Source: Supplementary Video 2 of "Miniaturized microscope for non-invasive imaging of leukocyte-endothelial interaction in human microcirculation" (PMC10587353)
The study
The authors build a miniature oblique back-illumination microscope, hold it against the inner lower lip of an awake human volunteer, and film blood cells in small vessels of the oral mucosa, in healthy and in locally inflamed tissue.

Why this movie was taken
It is the healthy-tissue recording used to look at white blood cells (leukocytes) and the vessel wall. There is no dye or label. Green light (530 nm) enters the tissue from one side of the lens and scatters back, so edges look shaded, as in phase-gradient contrast. Haemoglobin absorbs green, so red blood cells look dark; leukocytes do not absorb it and look brighter. Single greyscale panel, filmed at 200 frames per second with about 0.5 ms exposure. The paper's processing for this kind of video includes registration, cropping and a Kalman filter that smooths the fast blood flow. Many frames in the file are repeats, and no clock is printed. Scale bar 20 µm.

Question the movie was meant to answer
In a vessel of healthy oral mucosa, can individual leukocytes be seen, and how do they move relative to the vessel wall and the flowing blood?

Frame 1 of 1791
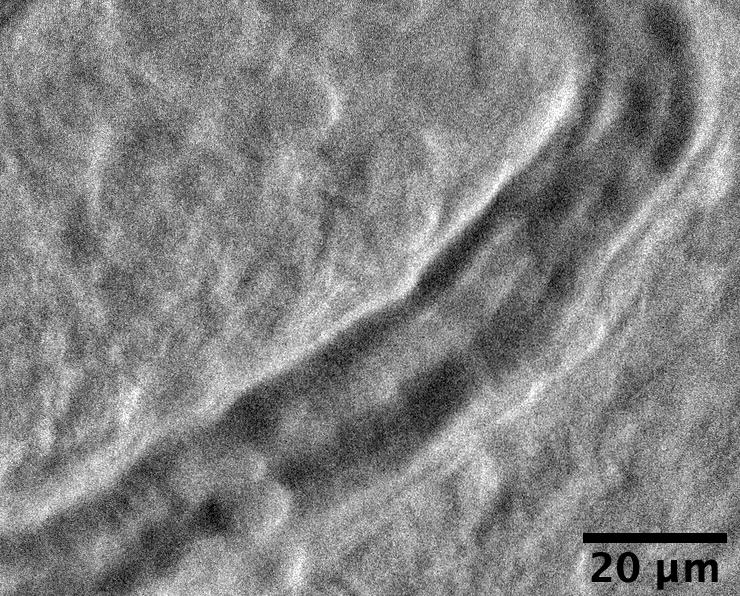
A small vessel in the lip mucosa carries blood around a bend and along a straighter stretch, through connective tissue whose fibres and cells give the mottled texture on both sides. Its lumen is roughly 15–19 µm wide, so it is probably a postcapillary venule, although one frame cannot show flow direction or rule out an arteriole. Red cells fill much of the lumen; their haemoglobin absorbs the green light, leaving dark streaks and patches aligned with the vessel. The paler stretches between them are probably plasma gaps or loosely packed red cells. The endothelium and its supporting layer lie at the sharp, shaded borders, which look continuous along most of the segment.

In venules generally, red cells crowd the centre and push leukocytes outward, where selectins can catch them briefly so that they roll; inflammation strengthens this capture and leads to firm adhesion. The recording asks how much of that happens in healthy tissue. Now the vessel is open and perfused-looking, with no crowd of cells lining its wall. Two rounded, pale bodies lie side by side near the far end of the straight stretch, one about 8 µm across beside the outer wall and a slightly longer one in mid-lumen. Both could be leukocytes, but only their movement can separate them from plasma gaps or wall features.

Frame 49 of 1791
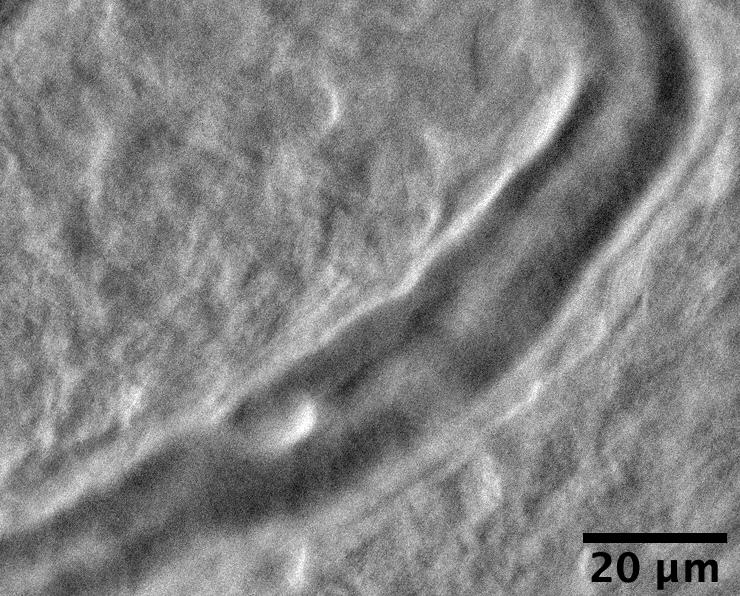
Two leukocytes are probably travelling slowly through the venule while the red cells stream past them. The body that lay in mid-lumen becomes a sharp, pale oval about 10 µm long and shifts toward the wall on the inner side of the bend, advancing roughly 12–15 µm; over the last third of the interval its bright leading edge gains only about 5 µm. The red-cell streaks run toward the bend at about 2 µm per frame, so the blood covers some 100 µm in the same interval and the cell lags far behind it. A freely carried cell would not lag like that. Brief selectin bonds that form at its front and break at its rear would explain it, although individual bonds and rotation are not resolved. The cell could be touching the wall above or below the focal plane.

The body beside the outer wall moves about 5 µm at first, then comes away from that wall and runs ahead, about 26 µm in all, becoming blurred in mid-lumen. Its continuous track makes a leukocyte likelier than a wall feature. Freed from its neighbour or from its own bonds, it speeds up but still lags the blood.

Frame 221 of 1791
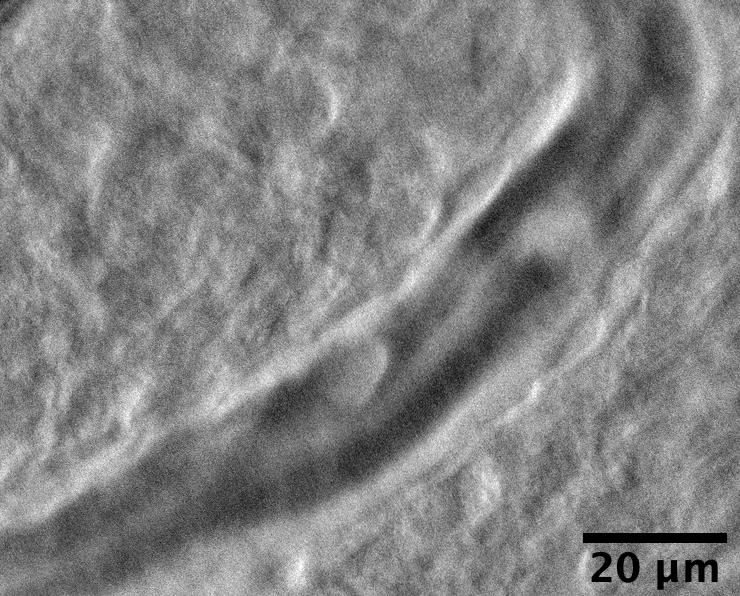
The leukocyte is now probably rolling along the endothelium on the inner side of the bend, and slowing. By this frame it sits against that wall in profile, a rounded body about 9 µm across that takes up roughly half the lumen, so the contact I could only suspect before is better supported. Its front edge advances about 12 µm toward the bend, roughly half of it early in the interval, then only about 1–2 µm between samples. Red cells in the remaining channel rearrange completely each time. The cell creeps almost to a standstill midway but never clearly stops, which fits selectin bonds turning over rather than firm integrin-mediated arrest; more bonds or locally lower shear could explain the slowing. It briefly looks wedge-shaped, perhaps deformed by flow, although passing red cells could mask its outline.

The second, blurrier body ahead keeps moving near mid-lumen and is braked in turn. It covers roughly 28 µm, more than half of that early, then settles to a creep similar to the first cell's. Abrupt braking of one coherent body favours another leukocyte, rolling on the wall above or below focus, over a plasma gap.

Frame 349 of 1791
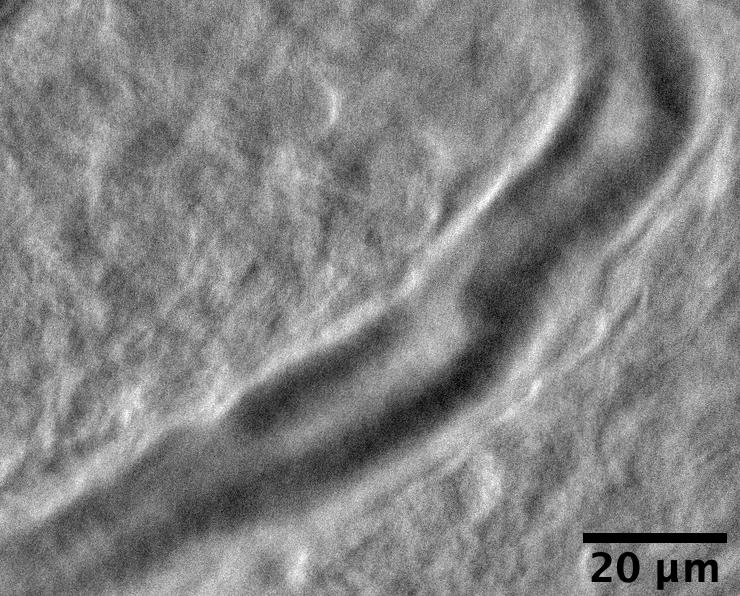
The leukocyte keeps rolling along the inner wall, and its pace is uneven. Its front edge creeps only about 1 µm between samples at first, then about 2 µm, then seems to jump about 6 µm at the end, roughly 13 µm in all. The slowing I noted was therefore temporary. Such stop-and-go travel is typical of selectin rolling, where a few long-lived bonds brake the cell until they break, and it argues against integrin-mediated arrest. The cell still reaches the wall, but its outline merges with a pale streak behind it, probably red-cell-poor plasma, so the last jump may be overestimated. Red cells squeeze past on its free side, and their dark column bends around it.

The second pale body stays traceable for most of the interval, advancing about 18 µm into the bend while the surrounding red-cell pattern is replaced. This weakens the plasma-gap explanation and favours another slow leukocyte, probably rolling out of focus. It outpaces the first cell, perhaps through fewer bonds or higher local shear.

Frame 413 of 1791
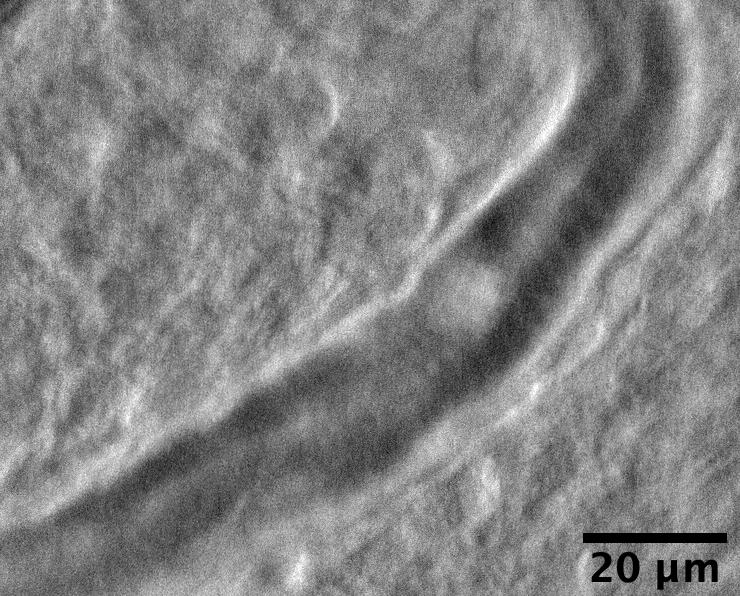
The leukocyte is still rolling slowly along the inner wall, creeping again after its last jump. Its front edge advances about 5–6 µm toward the bend, mostly in steps near 1 µm, and it never falls back, so most of the earlier jump was probably real. Free of the pale streak, the cell now shows as a round body about 10 µm across, as expected for a leukocyte. It stays close to the inner wall while the red cells passing on its free side change pattern, which fits a brake of short-lived selectin bonds; a near halt in the later part is too brief to call arrest.

Just downstream, a dark pocket beside the wall recurs from the middle of the interval. Red cells probably linger there in the slower flow sheltered by the leukocyte, although shading at its edge could contribute.

The second pale body fades in the bend and cannot be followed; it has probably moved on or left focus. Upstream, another leukocyte is probably being caught on the outer wall: late in the interval a pale patch comes in with the blood, slows within a few frames and pushes the dark red-cell column inward. Its outline is still faint.

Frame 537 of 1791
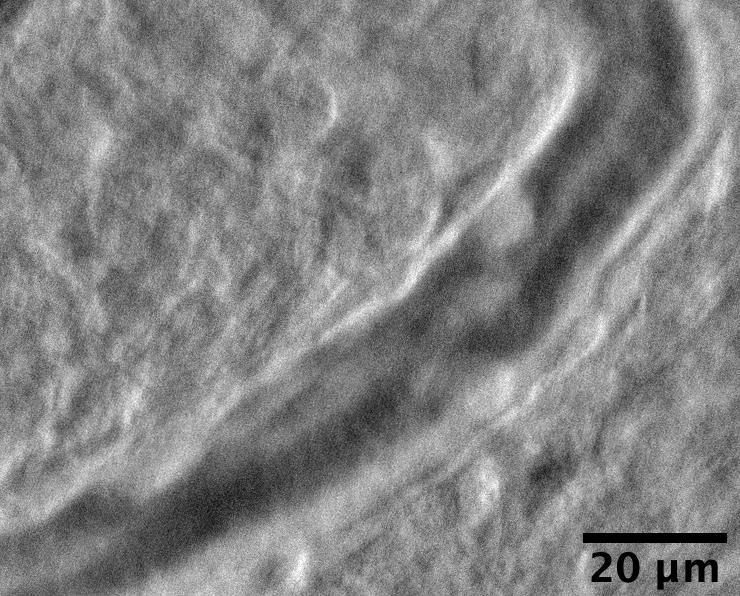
The leukocyte just caught on the outer wall now rolls along it, opposite the first. It stands out early as a pale bulge that pushes the dark red-cell column inward, as a solid cell should. Its front advances about 25–30 µm toward the bend, including a leap of 12–14 µm between two samples, then slows to about 2–5 µm per sample. That slowing suggests selectin bonds are braking it again. Its outline stretches into a long, pale rear, which could be shear deformation or red-cell-poor plasma trailing behind it.

The first leukocyte advances about 12 µm, creeping 1–2 µm per sample, then jumping 5–6 µm midway and roughly 3 µm at the end. It stays against the inner wall throughout, so repeated bond breakage and re-formation remains the best explanation. Red cells bend around both cells as they pass.

At the very end a long, pale body enters upstream along the inner wall, at first moving several times faster than the rollers, and begins to brake there. It is probably another leukocyte in the act of capture. Rolling on both walls is compatible with healthy tissue, where baseline selectin capture occurs; no cell shows sustained arrest.

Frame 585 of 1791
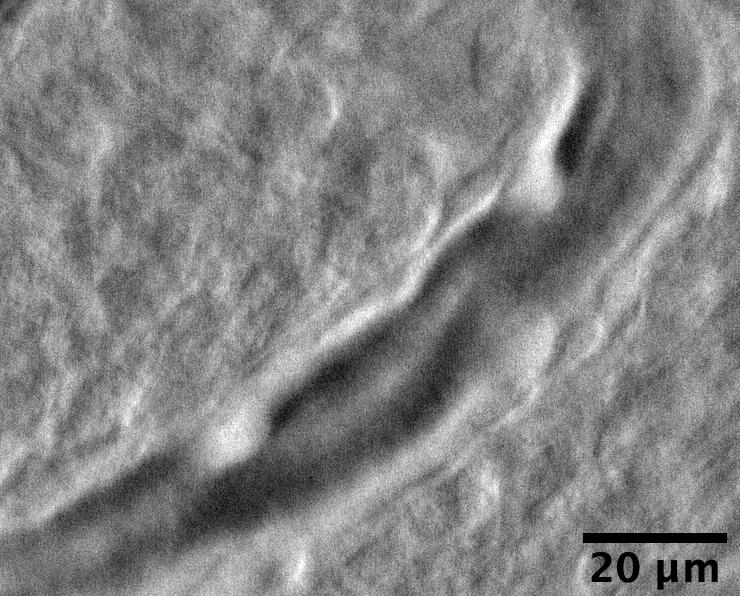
A third leukocyte finishes braking against the endothelium, upstream on the inner wall. It first appears as a pale wedge against the wall, then rounds into a body about 8 µm across. It advances roughly 12 µm toward the bend, first slowing from its fast entry and then rolling steadily, while the red-cell pattern changes beside it. The fall in speed on contact is what capture by selectins should look like, though no bond is visible. The wedge may be a partly hidden cell or one flattened by contact and shear.

The first leukocyte nearly halts early, then creeps forward and quickens near the end, about 6 µm in all. Its escape from the pause again fits selectin bonds holding, then breaking, without lasting arrest. The outer-wall cell holds roughly its recent pace, about 8–10 µm, and shows a rounded outline along the wall, which strengthens its identification as a leukocyte rather than a plasma gap.

Red cells thread between the three. A dark pocket recurs just downstream of both inner-wall cells, compatible with red cells in sheltered flow, though edge shading remains possible. Several slow rollers fit baseline capture in healthy mucosa; mild stimulation by probe contact cannot be excluded.

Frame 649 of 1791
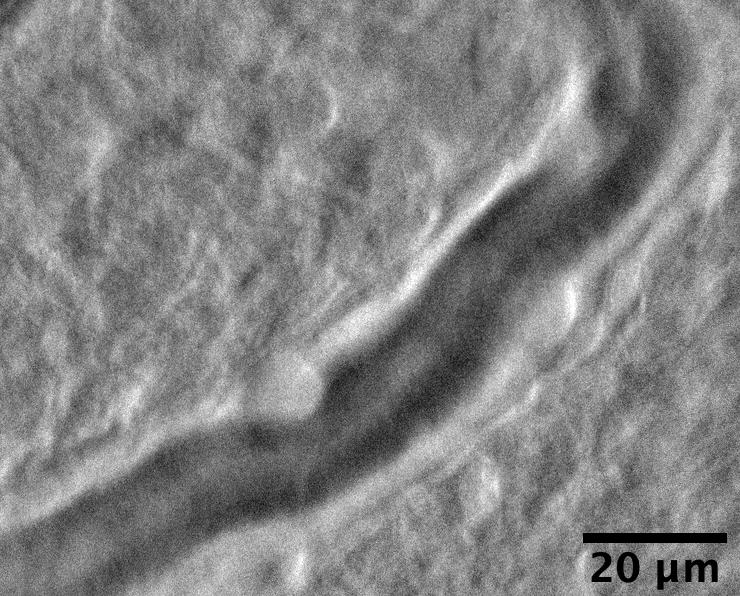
All three leukocytes are still rolling slowly toward the bend, each at its own uneven pace, so each is probably braked by its own small set of selectin bonds. The upstream inner-wall cell travels about 10 µm, more than half of it early, then nearly halts before creeping on. It ends as a smooth, round body about 10 µm across, so its earlier wedge shape was probably transient deformation or a partly hidden outline. The first leukocyte covers about 8–9 µm in small steps of 1–2 µm, without the larger jumps seen before.

The outer-wall cell slows further, to about 5 µm overall. Midway it shows a complete, rounded outline, which makes a plasma gap unlikely. Its lasting slowdown could mean more bonds or lower shear, but it keeps advancing, so firm integrin-mediated arrest is not shown.

Meanwhile the red-cell pattern is repeatedly replaced in the channel between them, so three wall-bound cells narrow the venule without blocking it.

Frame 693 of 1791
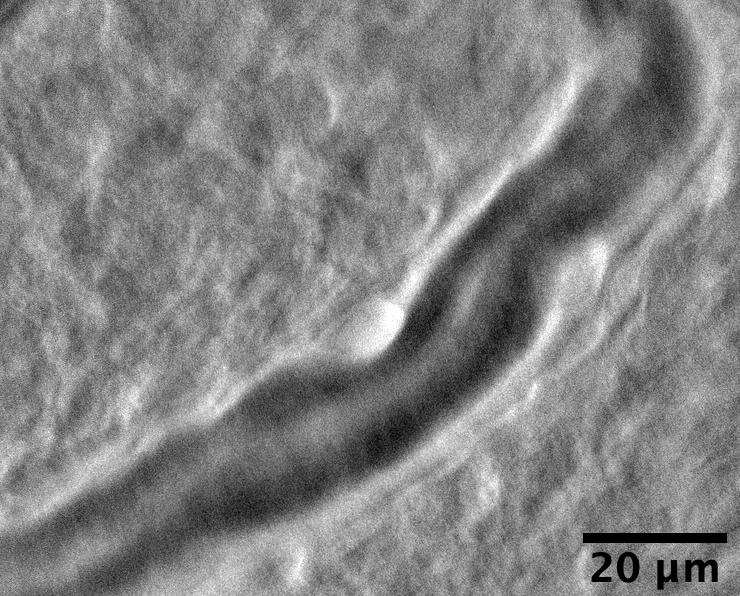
The upstream inner-wall leukocyte now rolls fastest of the three clearly slow cells, advancing about 14 µm toward the bend. After a short creep it surges roughly 4 µm between samples, then takes steps of 2–3 µm and settles to about 1.5 µm. During the surge it looks drawn out along the endothelium, then rounds up as it slows. The stretch could be shear pulling on a cell held at its rear until selectin bonds let go, though plasma beside it could blur its outline. Red cells quickly refill the lumen behind it, so its passage leaves no lasting obstruction.

The outer-wall leukocyte creeps about 7–8 µm without stopping, which further weakens firm arrest. A pale strip trails it along the wall; this may be red-cell-poor plasma or a stretched rear, and a membrane tether cannot be resolved.

The first leukocyte probably rolls about 10 µm farther into the bend, but its outline becomes too diffuse to track precisely. Red cells still stream past all three.

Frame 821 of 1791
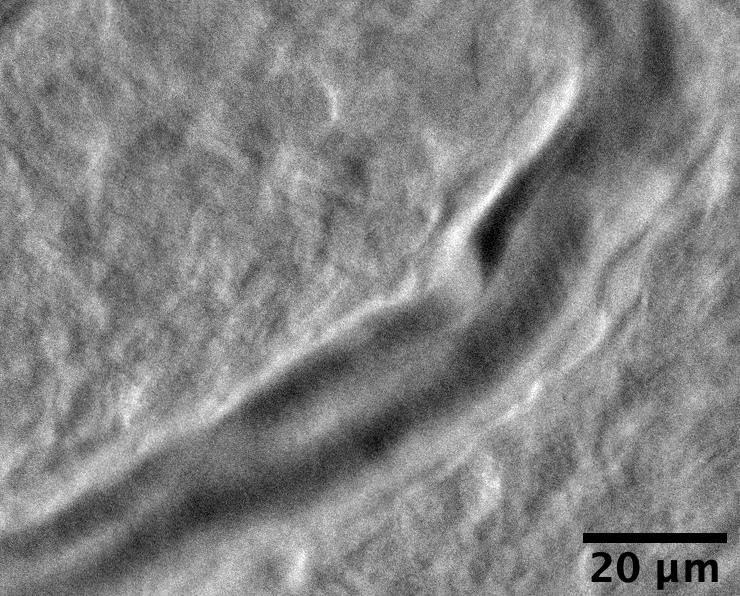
The upstream inner-wall leukocyte keeps rolling along the endothelium, creeping and then speeding up, as expected if the selectin bonds braking it change in number. Its front advances about 12–15 µm: early steps are 1–2 µm, later ones 2–3 µm, with no full stop, so firm arrest remains unsupported. It bulges as a rounded body into the lumen, then ends as a paler wedge; shear may be deforming it, though a focus shift or overlapping red cells could also explain this.

The dark pocket just downstream returns, strongest at the end. It travels with the cell and varies in darkness, which strengthens the idea of red cells slowed in its lee, although edge shading may still contribute.

The outer-wall leukocyte rolls about 12 µm, at one of its slowest paces so far. Its outline flattens and pales, but the bulge it makes in the red-cell column stays traceable to the end, so it is still in contact. The first leukocyte rolls out around the bend at the start of the interval and is lost. Red cells keep streaming past, and no new roller appears upstream, so the wall stays clear behind the passing cells.

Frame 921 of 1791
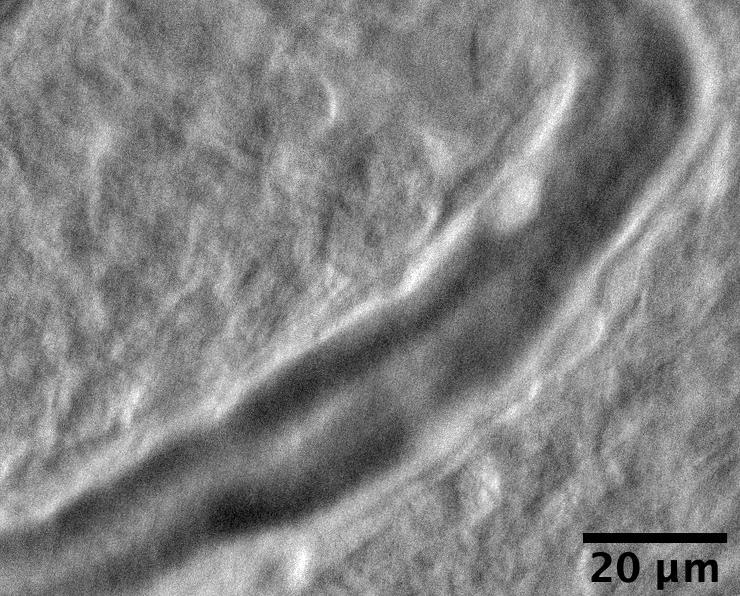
The upstream inner-wall leukocyte keeps rolling, and its selectin brake probably loosens toward the end. Its body advances about 12 µm: steps of about 1–2 µm, a near halt midway, then an acceleration to about 4 µm in the last step. Bonds breaking faster than they re-form would explain this, although stronger local shear could too. The cell rounds up early, looks like a teardrop against the endothelium, then ends compact, about 7–8 µm across; reversible deformation under shear is likely, but a focus change could contribute.

The dark pocket downstream fades while the cell still bulges into the lumen, so edge shading alone is unlikely; red cells were probably held there and then washed out.

The outer-wall leukocyte speeds up, rolling about 25 µm around the outside of the bend before it disappears, leaving red cells filling the lumen to that wall. Upstream, a new pale patch comes in along the outer wall near the end, at about half the speed of the blood. It is too fast to be rolling firmly and could be a leukocyte making its first contacts or plasma.

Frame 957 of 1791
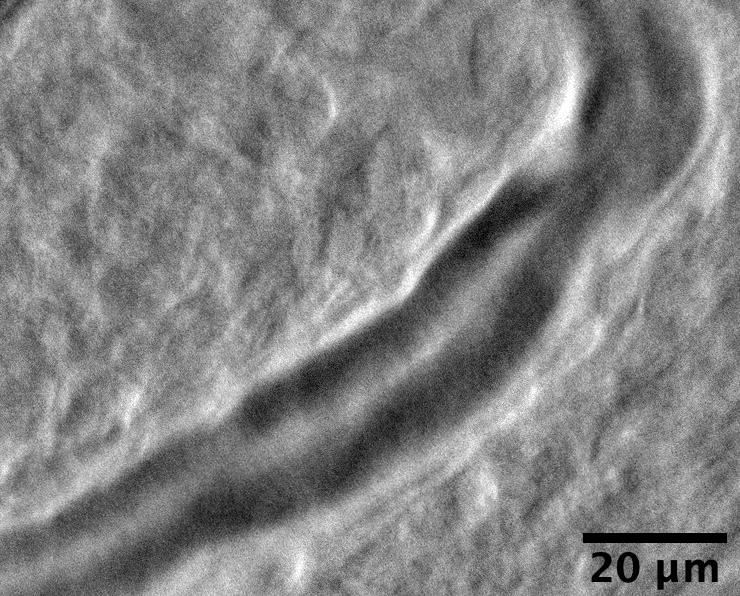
Another leukocyte has probably come onto the outer wall and is being braked there. The pale patch that came in fast can be followed throughout; it becomes a wedge that dents the red-cell column and advances about 33 µm toward the bend, its pace falling by roughly a third to a half while the blood pattern beside it changes. That suggests a deformable cell dragged along the endothelium, perhaps by few selectin bonds. It flattens and pales at the end, so plasma remains possible.

The inner-wall leukocyte keeps the quicker pace it reached before, then speeds up further as it enters the bend, about 10 µm in all. Its bonds are probably failing faster than they form, or the shear is higher there; it does not arrest. The dark pocket returns along its downstream, luminal side, while red cells refill the wall behind it.

Upstream, red cells run as two bands around a pale central streak. This may be plasma between streams that merged out of view, an arrangement known in venules, though optical shading could contribute.

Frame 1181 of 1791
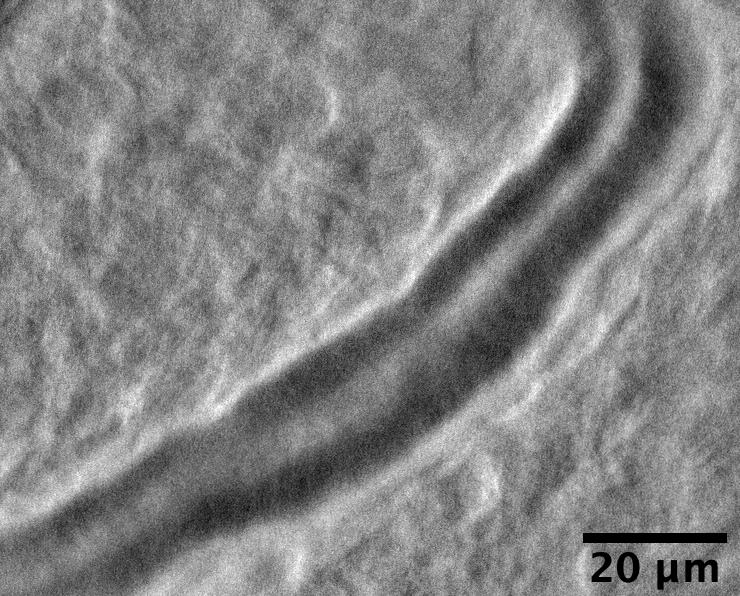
The two remaining leukocytes leave the segment along the endothelium, and the venule returns to carrying mainly red cells. The inner-wall cell advances about 15 µm into the bend early on, roughly twice its travel over the previous interval of similar length, and is then lost. Its selectin bonds probably failed faster than they re-formed, although higher shear in the bend could contribute. The outer-wall body keeps slowing, covers roughly 20 µm and displaces the red-cell column as a rounded bulge, making a leukocyte likelier than plasma. It lingers against the outside of the bend, then moves off quickly and disappears. Neither exit shows whether the cell detached or kept rolling out of view.

Afterward, red cells occupy both sides and no new roller is evident. This transient contact fits baseline capture without lasting adhesion.

The pale central streak persists as the blood pattern changes, ending narrow and continuous around the bend. That supports plasma between two red-cell streams, although optical shading remains possible.

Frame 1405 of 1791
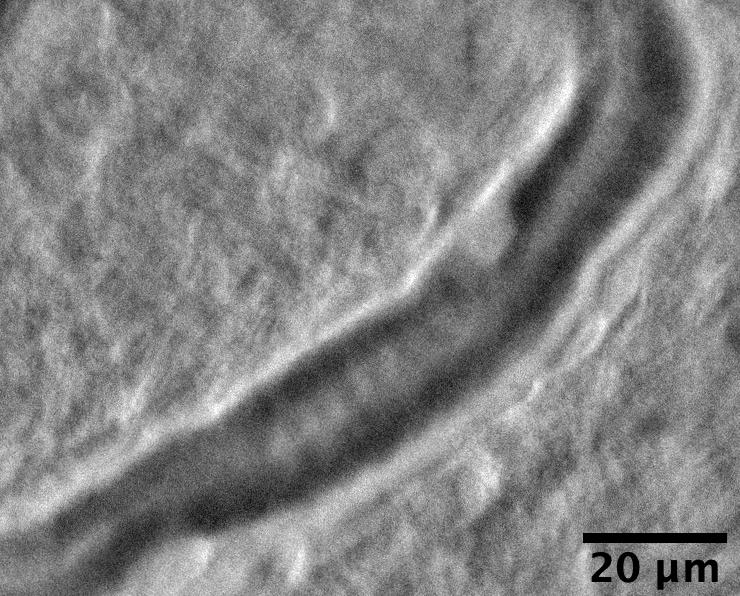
Leukocytes return to both walls, so capture by the endothelium continues after the clear spell. The lumen holds only red cells and pale plasma-like streaks early on. A pale body then comes along the outer wall, brakes before the bend and pushes the red-cell column inward for over a hundred frames before fading in the bend; such a slow, coherent track makes a leukocyte likelier than plasma.

Soon after it, a pale body that first travels with the blood slows abruptly near the inner wall and rounds up at about 8–9 µm. From there it advances about 20 µm toward the bend, gradually bulging from the wall in profile while the red-cell pattern beside it is replaced. The drop to about a tenth of the blood's speed or less is probably its first selectin bonds taking hold. It never arrests. Its pale body merges with the wall, but nothing shows it crossing. The dark pocket forms in its lee only once the cell bulges in profile, again compatible with sheltered red cells or edge shading.

Near the end another pale, rounded body settles far upstream on the outer wall. The central streak fades and returns, which favours changing red-cell packing over fixed optical shading.

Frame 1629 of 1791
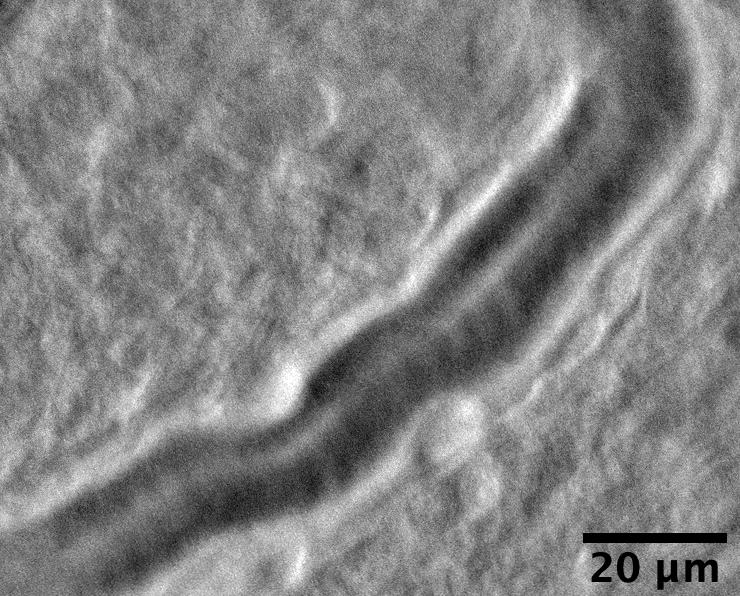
Capture goes on in this healthy venule, with rollers again on opposite walls. The previous inner-wall roller advances about 25–30 µm into the bend, its dark pocket ahead of it early on, and is lost there well after midway. Its replacement enters upstream on the same wall, brakes within a few frames to a round body about 8 µm across, then moves roughly 9, 4 and 10 µm between samples. That brake-and-release pace fits selectin bonds holding, then failing.

The rounded body already on the outer wall is the slowest cell so far, creeping only about 4 µm over some hundred frames. It moves off just as the newcomer arrives opposite, perhaps because the narrowed channel raises the drag on it, then accelerates to roughly 15 µm in the last step, about 10 µm across. Both cells surge together at the end, which points to a change in flow as well as in bonds. The outer cell lies at or slightly beyond the earlier red-cell border, perhaps in the plasma layer or on wall out of focus; such speed makes a cell crawling through tissue unlikely.

The staggered leukocytes squeeze the red cells into an S-shaped, still-open stream. The central streak bends with it, supporting displaced plasma, although shading remains possible. Neither cell arrests lastingly or visibly crosses the endothelium.

